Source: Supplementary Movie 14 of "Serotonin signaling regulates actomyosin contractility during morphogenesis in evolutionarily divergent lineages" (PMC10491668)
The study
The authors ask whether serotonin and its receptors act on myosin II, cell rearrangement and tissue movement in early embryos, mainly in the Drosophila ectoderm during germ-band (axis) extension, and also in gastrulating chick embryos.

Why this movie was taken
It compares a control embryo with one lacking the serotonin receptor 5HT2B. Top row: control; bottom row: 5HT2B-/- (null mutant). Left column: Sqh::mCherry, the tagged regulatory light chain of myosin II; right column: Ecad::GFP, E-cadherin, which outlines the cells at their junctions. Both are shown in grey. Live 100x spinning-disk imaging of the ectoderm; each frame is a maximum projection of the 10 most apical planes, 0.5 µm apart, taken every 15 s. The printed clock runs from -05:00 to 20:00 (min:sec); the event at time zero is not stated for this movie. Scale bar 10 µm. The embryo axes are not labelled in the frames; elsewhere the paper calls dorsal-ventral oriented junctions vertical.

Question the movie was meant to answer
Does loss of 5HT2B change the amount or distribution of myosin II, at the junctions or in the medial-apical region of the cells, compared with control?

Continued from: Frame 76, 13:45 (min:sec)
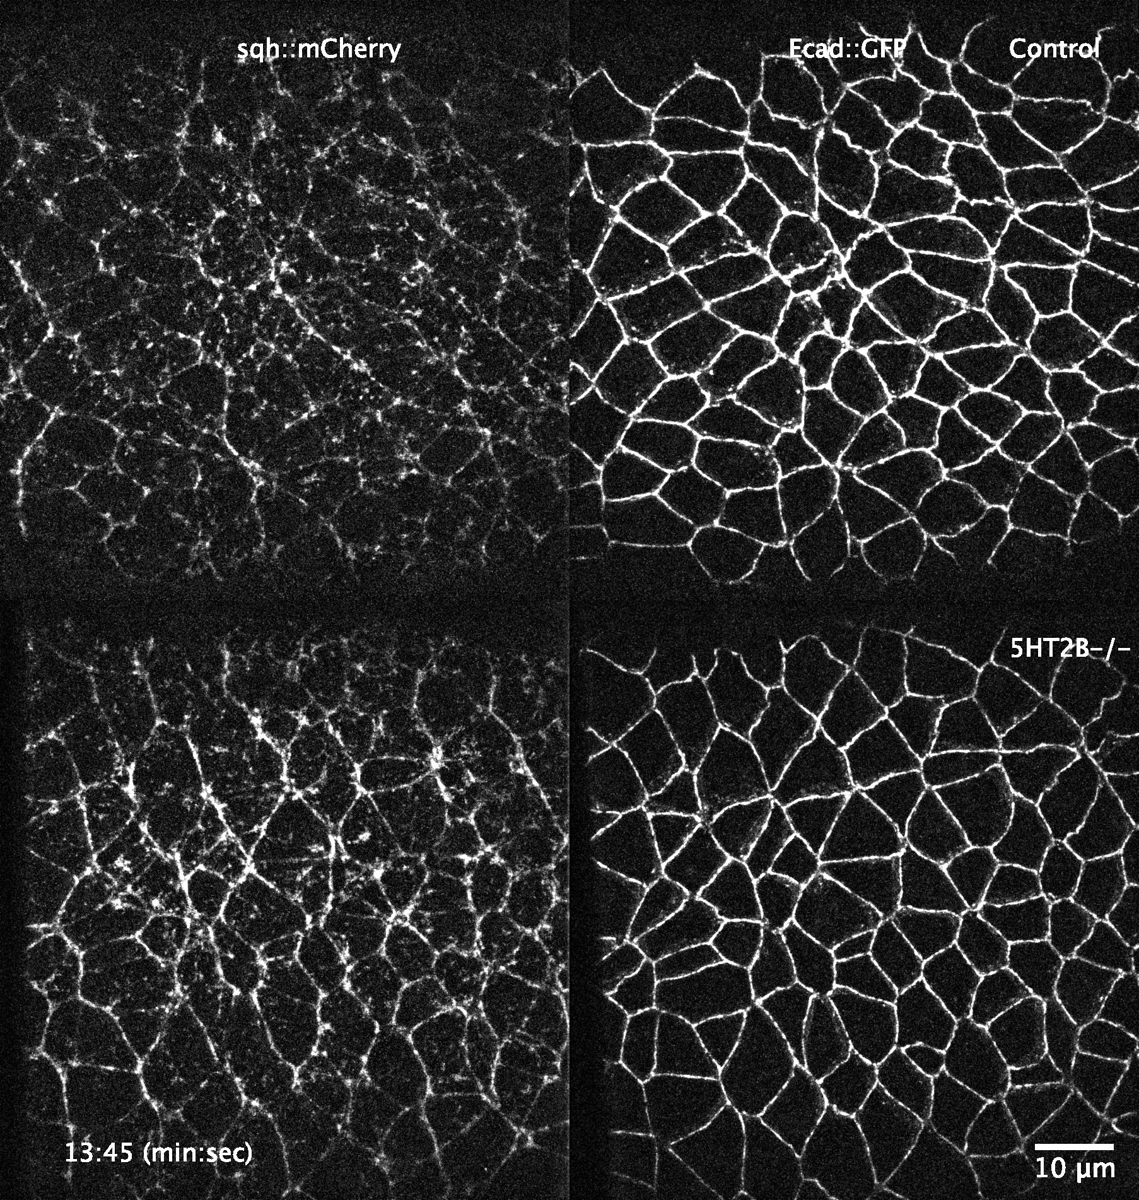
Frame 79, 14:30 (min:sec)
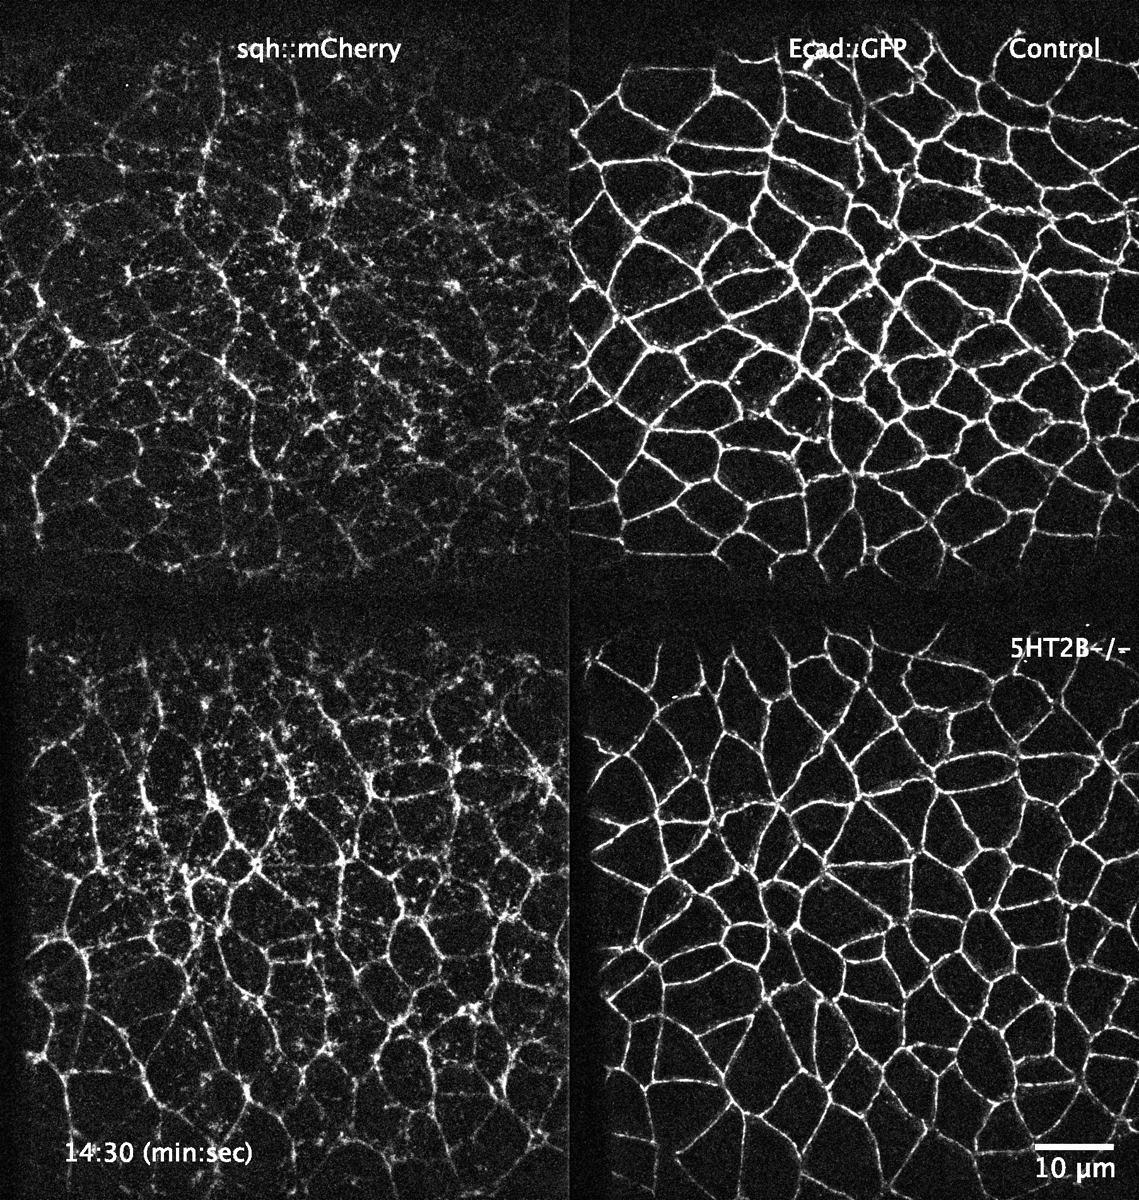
Control cells are releasing the contraction that crushed the crowded apices at 13:45, so it was a reversible pulse rather than progressive constriction. Within 30 to 45 seconds the dense, jagged E-cadherin patch opens into separate small apices. Their contacts remain kinked, with puncta alongside, as expected if membrane slack outlasts the pull. Contraction may now be passing to other cells: farther from the formerly stretched edge, an apex is small and irregular with wavy belts, and by 14:30 an arc of Sqh clusters lines it. A broken vertical Sqh line also becomes longer and more continuous, though overall myosin does not rise. The five-cell vertex moves nearly 3 µm, still unresolved.

5HT2B-/- cells stay about 1.5 times richer in junctional myosin, with a medial pool only slightly above the control's. Medial clumps are prominent at 14:00 to 14:15, especially around the small central apices; by 14:30 several roughly parallel vertical lines stand out and bright Sqh rings one small apex. The large central cell shifts only about 1 µm and its contacts stay straight, but the sheet around it keeps narrowing and lengthening at close to the control's rate.

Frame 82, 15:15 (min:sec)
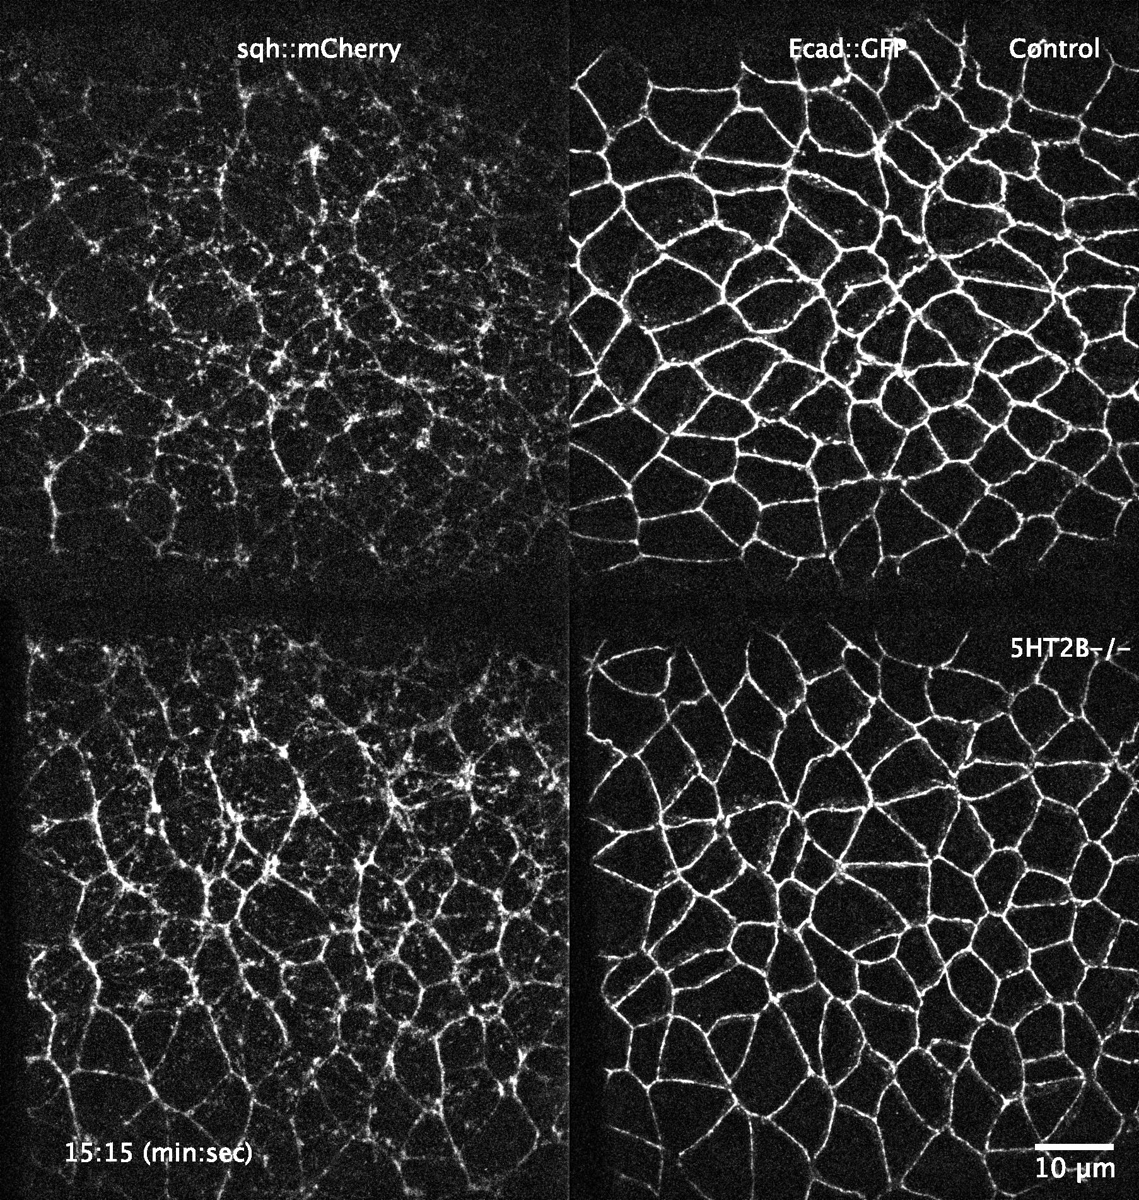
Control cells gather contractile myosin onto a few junctions as the earlier clusters disperse, while apical pulsing continues next door. The Sqh arc seen at 14:30 gives way to a compact focus at a vertex by 15:00 to 15:15, with a line trailing from it and another along the adjoining rounded cell. The previously kinked contacts there become smoother, so junctional tension, probably with apical relaxation, may be taking up the slack. Nearer the crowded group, one apex narrows again and its belt folds beside Sqh clusters, so contraction is staggered between neighbours. The five-cell vertex moves about 4 µm and its contacts still converge on a small, E-cadherin-poor cluster.

5HT2B-/- cells shift the same way: clumps over the apices near the centre thin out, and long vertical Sqh lines become smoother and more continuous, while medial myosin persists to either side. The excess now lies mainly on the junctions, about 1.5 times the control's, since the control's medial pool has nearly caught up. Central cells shift only about 2 µm and most contacts stay straight. Both pools still rise and fall without the receptor, though whether the same molecules pass between them cannot be told.

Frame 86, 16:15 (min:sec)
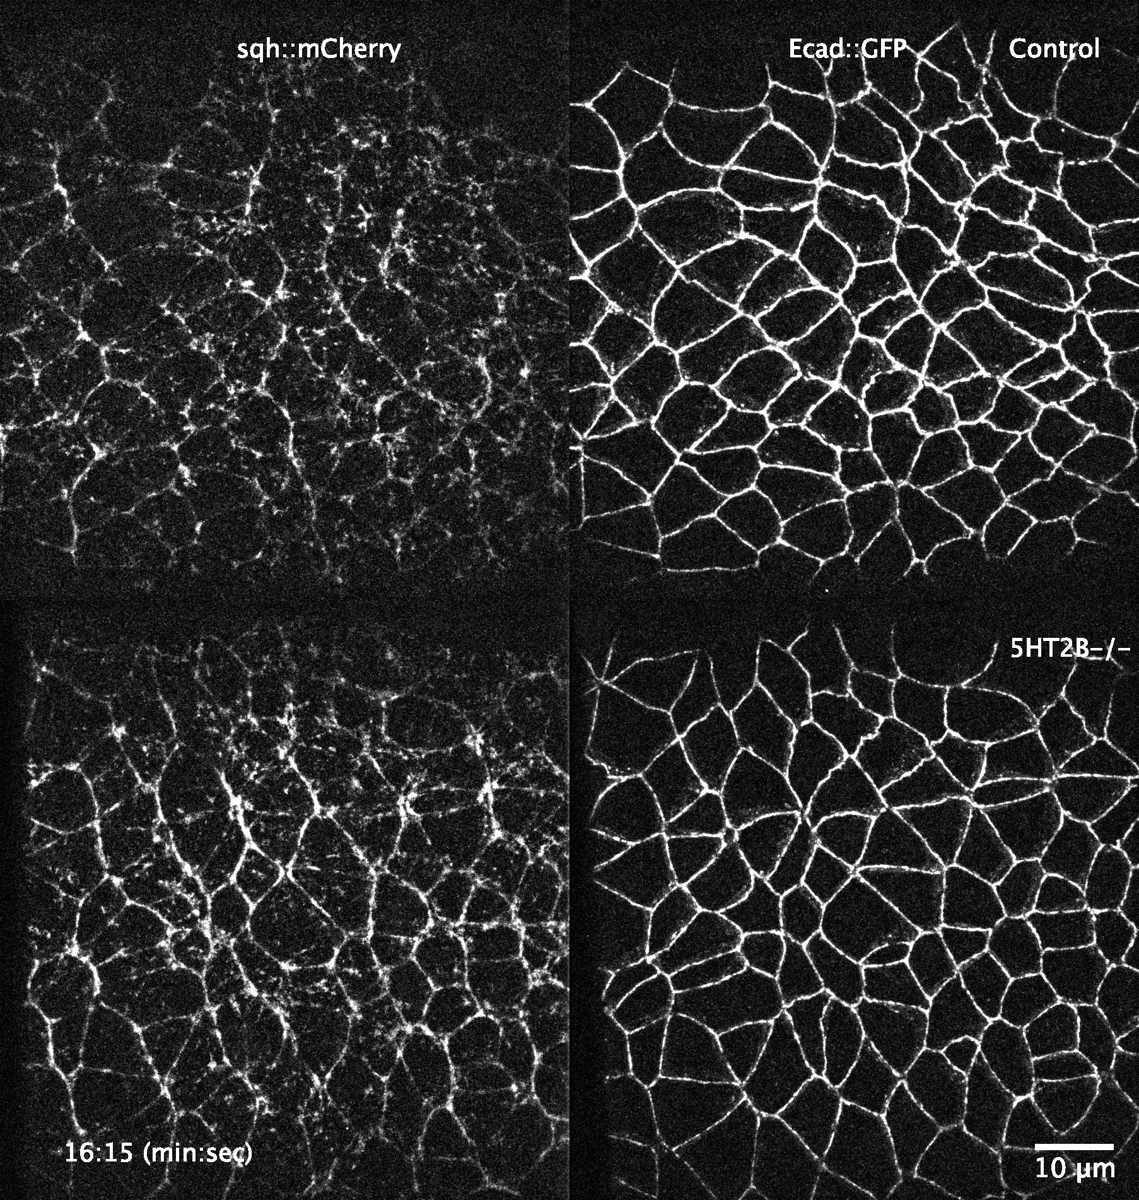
Control cells are passing apical contraction around the sheet, releasing it in one group while a neighbour begins to pull. In the crowded group, jagged E-cadherin belts persist to about 15:45, then several apices open into smoother outlines; one small apex stays kinked. Within the same half minute, a cell beside a multicellular vertex farther along the sheet becomes star-shaped with wavy, inward-drawn contacts, and Sqh clusters lie close to it. The compact Sqh focus seen at 15:15 fades by 15:45 and clusters spread over nearby apices, so its accumulation on junctions was brief. Cells far from the formerly stretched edge move toward it by about 2 µm, those nearest it by less than 1 µm, again fitting convergence.

5HT2B-/- cells also go from smooth junctional lines to scattered medial clumps, which spread by 16:00, while strong vertical lines persist near the centre at 16:15. Their far cells likewise move about 2 µm toward the edge while the nearest stay put, so this sheet converges at least as fast. Contacts stay mostly straight and central cells shift about 1 to 2 µm. The excess of junctional myosin remains, and goes with smooth narrowing of the sheet rather than crumpled apices.

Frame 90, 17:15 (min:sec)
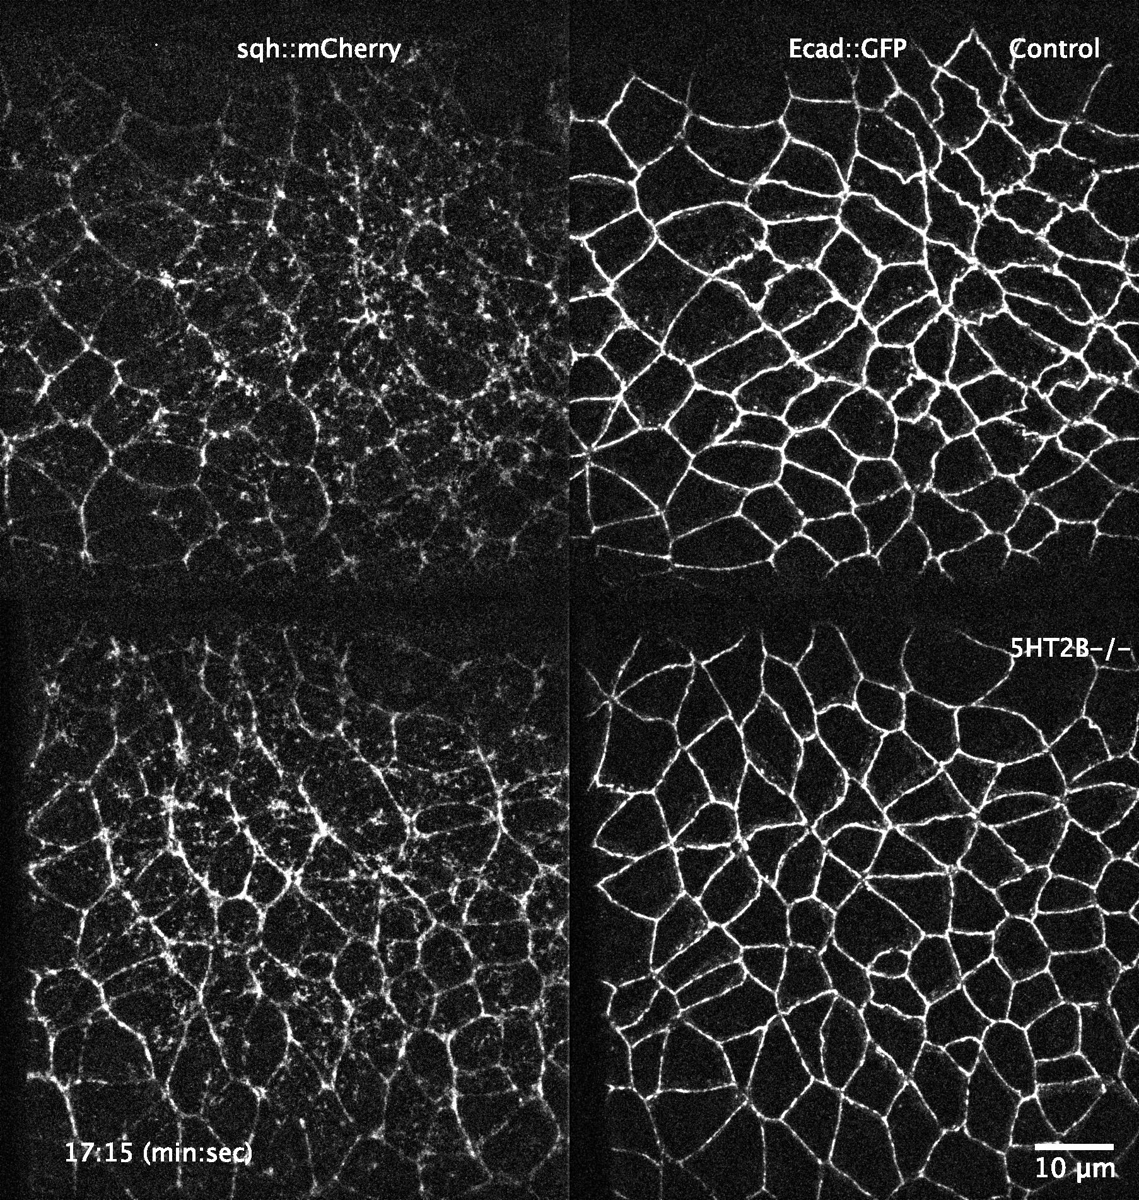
Control cells keep handing apical contraction to their neighbours, and two fresh pulses appear within this minute. By 16:45 the contact between a large cell and its narrow neighbour buckles, then stays folded with E-cadherin puncta beside it while a Sqh focus sits nearby. From 17:00 another apex shrinks and rounds, its belt scalloped among dense Sqh clusters, so local myosin is probably pulling it in. One small apex in the crowded group crumples and partly reopens. Meanwhile successive vertical contacts align into a straighter line carrying weak Sqh, suggesting shared tension. The five-cell vertex moves about 3 µm and may be opening into a short transverse contact, though this is not yet secure.

5HT2B-/- cells move from scattered medial clumps to strong vertical lines and a bright central focus by 17:00 to 17:15. An arc of Sqh clumps at 16:45 lies near a contact that looks wavy at 17:15, so the excess may deform cells locally, but most contacts stay straight and central cells shift at most about 2 µm.

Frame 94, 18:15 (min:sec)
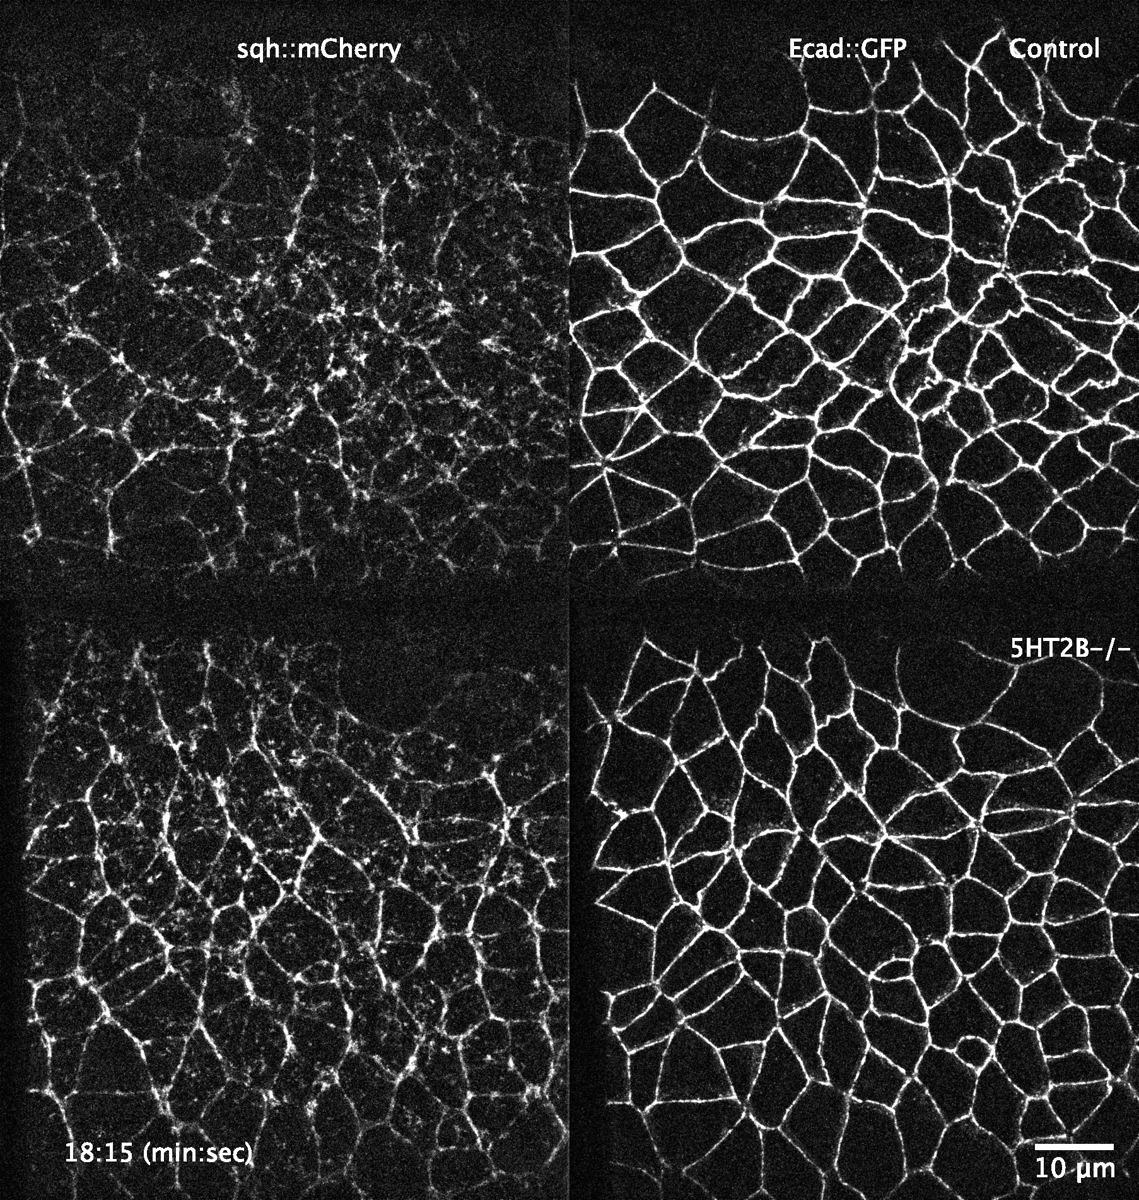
Control cells now contract as a small neighbouring group. The crumpled apex in the crowded patch is joined from 17:45 by the apices next to it, and by 18:15 they form a short string of small, scalloped outlines with dense Sqh clusters over them. Local apical pulling is the likely cause, perhaps spread by shared tension or common upstream Rho1 activity. The contact folded at 16:45 smooths out, so that strain was brief. The rounded scalloped apex turns angular without clearly shrinking further. Vertical Sqh lines sharpen away from the patch. At the five-cell vertex the contacts stay about 2 µm apart with little E-cadherin between them, so the opening that appeared at 17:15 has persisted, though a new belt has not yet filled it.

5HT2B-/- cells keep their excess junctional myosin, with prominent medial clumps until 18:00 and then clearer vertical lines. One small apex becomes rounder beside Sqh clumps, and a few contacts farther from the formerly stretched edge kink, so local deformation does occur. Central cells shift only about 1 to 2 µm, but the sheet narrows by about 3% a minute, close to the control's 4%.

